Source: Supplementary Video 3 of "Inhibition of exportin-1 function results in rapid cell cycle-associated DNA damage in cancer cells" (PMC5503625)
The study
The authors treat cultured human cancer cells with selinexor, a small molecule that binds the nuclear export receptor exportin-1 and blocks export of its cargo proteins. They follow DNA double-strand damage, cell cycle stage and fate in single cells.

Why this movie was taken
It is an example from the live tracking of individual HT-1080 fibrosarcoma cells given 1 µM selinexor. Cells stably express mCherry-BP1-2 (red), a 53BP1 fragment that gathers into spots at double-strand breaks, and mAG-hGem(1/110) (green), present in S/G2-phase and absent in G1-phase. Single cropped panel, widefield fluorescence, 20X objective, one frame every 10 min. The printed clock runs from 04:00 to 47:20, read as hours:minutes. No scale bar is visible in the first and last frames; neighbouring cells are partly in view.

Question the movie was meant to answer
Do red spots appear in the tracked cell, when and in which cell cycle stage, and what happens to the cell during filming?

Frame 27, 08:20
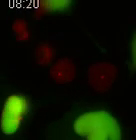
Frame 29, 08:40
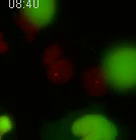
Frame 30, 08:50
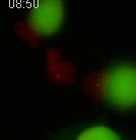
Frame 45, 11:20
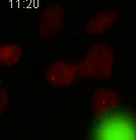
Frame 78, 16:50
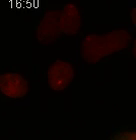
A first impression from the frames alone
A prolonged mitosis ends in joined ring-shaped nuclei, and the cell soon re-accumulates hGem. Seen: this cell stays round about twice as long as the first dividing neighbour, loses hGem, shows no clear two-way split, and by 13:50-14:00 has bright joined mCherry-BP1-2 nuclei around dark round holes, still present at 16:20. hGem rises from about 15:00. Nearby normally divided daughters that can be followed stay low. Established: exportin-1 also acts at kinetochores and centrosomes; ring nuclei form after faulty chromosome segregation. Inference: export block may damage some mitoses, and the doubled product may pass G1 faster, for instance by carrying over more cyclin or cytoplasm or by missing the mother-cell stress signal. A single case.

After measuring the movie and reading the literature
One drug-treated cell leaves mitosis with ring nucleus
In cancer cells given an exportin-1 blocker, one bystander cell that probably already had a misshapen nucleus rounds up for at least 1.7 hours and comes out with a two-lobed nuclear mass pierced by a hole, then begins to show the S-phase marker; no untreated movie exists, so the drug cannot be blamed.

What cannot be tested comes first: no untreated movie, no mutant, and no DNA or membrane label. Drug cause, chromosome missegregation and failed cytokinesis therefore stay open. Everything below concerns one cell.

The ring is real. A hole is detected in 12 of 15 frames between 13:50 and 16:10, with red down to 4-24% of its surroundings in 11 of them. The second hole is shallow. A hidden sister nucleus would have filled the main hole. No deep lasting hole was found in four other HT-1080 selinexor movies, though the detector missed shallow dips in newborn daughters of s007.

The history differs from the first reading. A large lobed, hGem-rich nucleus lies at the bottom edge where the round cell later appears. It is probably the mother, so the abnormality may predate this mitosis. The rounded period is between 1 h 40 min and about 4 h. Neighbours entered the crop already round, so 'twice as long' is not secure. Nor is slowness distinctive: in 2 of 2 movies with a whole mitosis, cells stayed round for about 3.5 and 7 h and then split cleanly.

Whether division failed cannot be seen. Exit is blurred, overlapped and at the crop edge. The lobes stay joined to 16:10, but area does not settle the matter: the mass is 860-950 px, the tracked nucleus about 530, and some single neighbours 800-875.

The hGem rise is genuine but small, from 3 to 12 by 16:40, about a twentieth of the mother's level, while red falls. Evidence against a clean nuclear signal is that green in the hole and just outside is nearly as high, perhaps from compression or blur. 'Neighbours stay low' is also too strong: one equals the ring cell at 15:30 (6.0 against 5.8) before the ring cell passes it. The rise seems early, 2-3.5 h after exit against about 7-8 h in two tracked cells and 4-6 h in untreated cells, but gains are unmatched.

Figure 5, the text and the video legends of the source paper do not describe this cell. The group's earlier paper reports that progeny of selinexor-treated divisions mostly die or stop in G1. Ring nuclei are a known sign of missegregation.

Verdict: one toroidal, two-lobed mitotic exit, a known kind, in a cell probably already misshapen. A useful test is its frequency with DNA and membrane labels, with and without drug.

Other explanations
1) Two ordinary daughters lying side by side with dimpled newborn nuclei (20%). For: dips in s007 newborns. Against: near-black hole, detected 13:50-16:10 with one 30-min gap; the lobes do not part.
2) One large folded or lobed nucleus re-formed after mitosis, including mitotic slippage (20%). For: lobed mother, and area within the range of large single neighbours. Against: mAG is lost within about 20-30 min as in normal splits, and two lobes appear by frame 60.
3) As to cause: spontaneous HT-1080 abnormality or pre-existing polyploidy unrelated to drug (at least as likely as a drug cause; compatible with the best reading). For: lobed mother; toroidal nuclei in 80% of screened lines according to PMC10822581. Not testable here.
4) hGem rise as neighbour light, bleed-through or compression (15% for all of it). For: green in hole and halo, chroma blocks. Against: the green blob follows the cell and R falls as G rises.
5) Cyclin carry-over or missing mother-cell stress signal (first reader): untested; no evidence either way.

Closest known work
Nearest opened: PMC4585873 (passages). Same drug and HT-1080 FUCCI tracking: 42% go to and through mitosis, 8% of deaths occur in mitosis, progeny mostly die or arrest in the next G1. Differs: no ring or joined nuclei in the passages read; its supplements were not seen.
PMC10822581 (opened): toroidal nuclei as a chromosome-missegregation marker in fixed U2OS and HeLa cells, citing 80% of screened lines. Same: doughnut nucleus. Differs: no XPO1 inhibitor, no live mitosis. Its source, PMC8032240, is not in the open collection.
PMC12246119 (abstract only): Crm1 recruits RanBP2/RanGAP1/Ubc9 to kinetochores and spindles. A possible mechanism, not tested here.
Left as new: one live example of a toroidal, two-lobed mitotic exit in a selinexor-treated HT-1080 cell with a possibly early hGem rise.

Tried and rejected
Repeated frames: none found. Sister nucleus hidden under the rings: rejected, the hole is nearly black. Red bleed-through: rejected, R falls as G rises. Long mitosis as special to this cell: rejected, longer ones split cleanly in s005 and s006. Area as proof of two nuclei: rejected, single neighbours reach 800-875 px. Tracking in s003 failed after frame 52, where a bright neighbour merged, and later values are discarded. Searches on XPO1 inhibition with mitotic delay or multinucleation gave no direct match by title or opening.

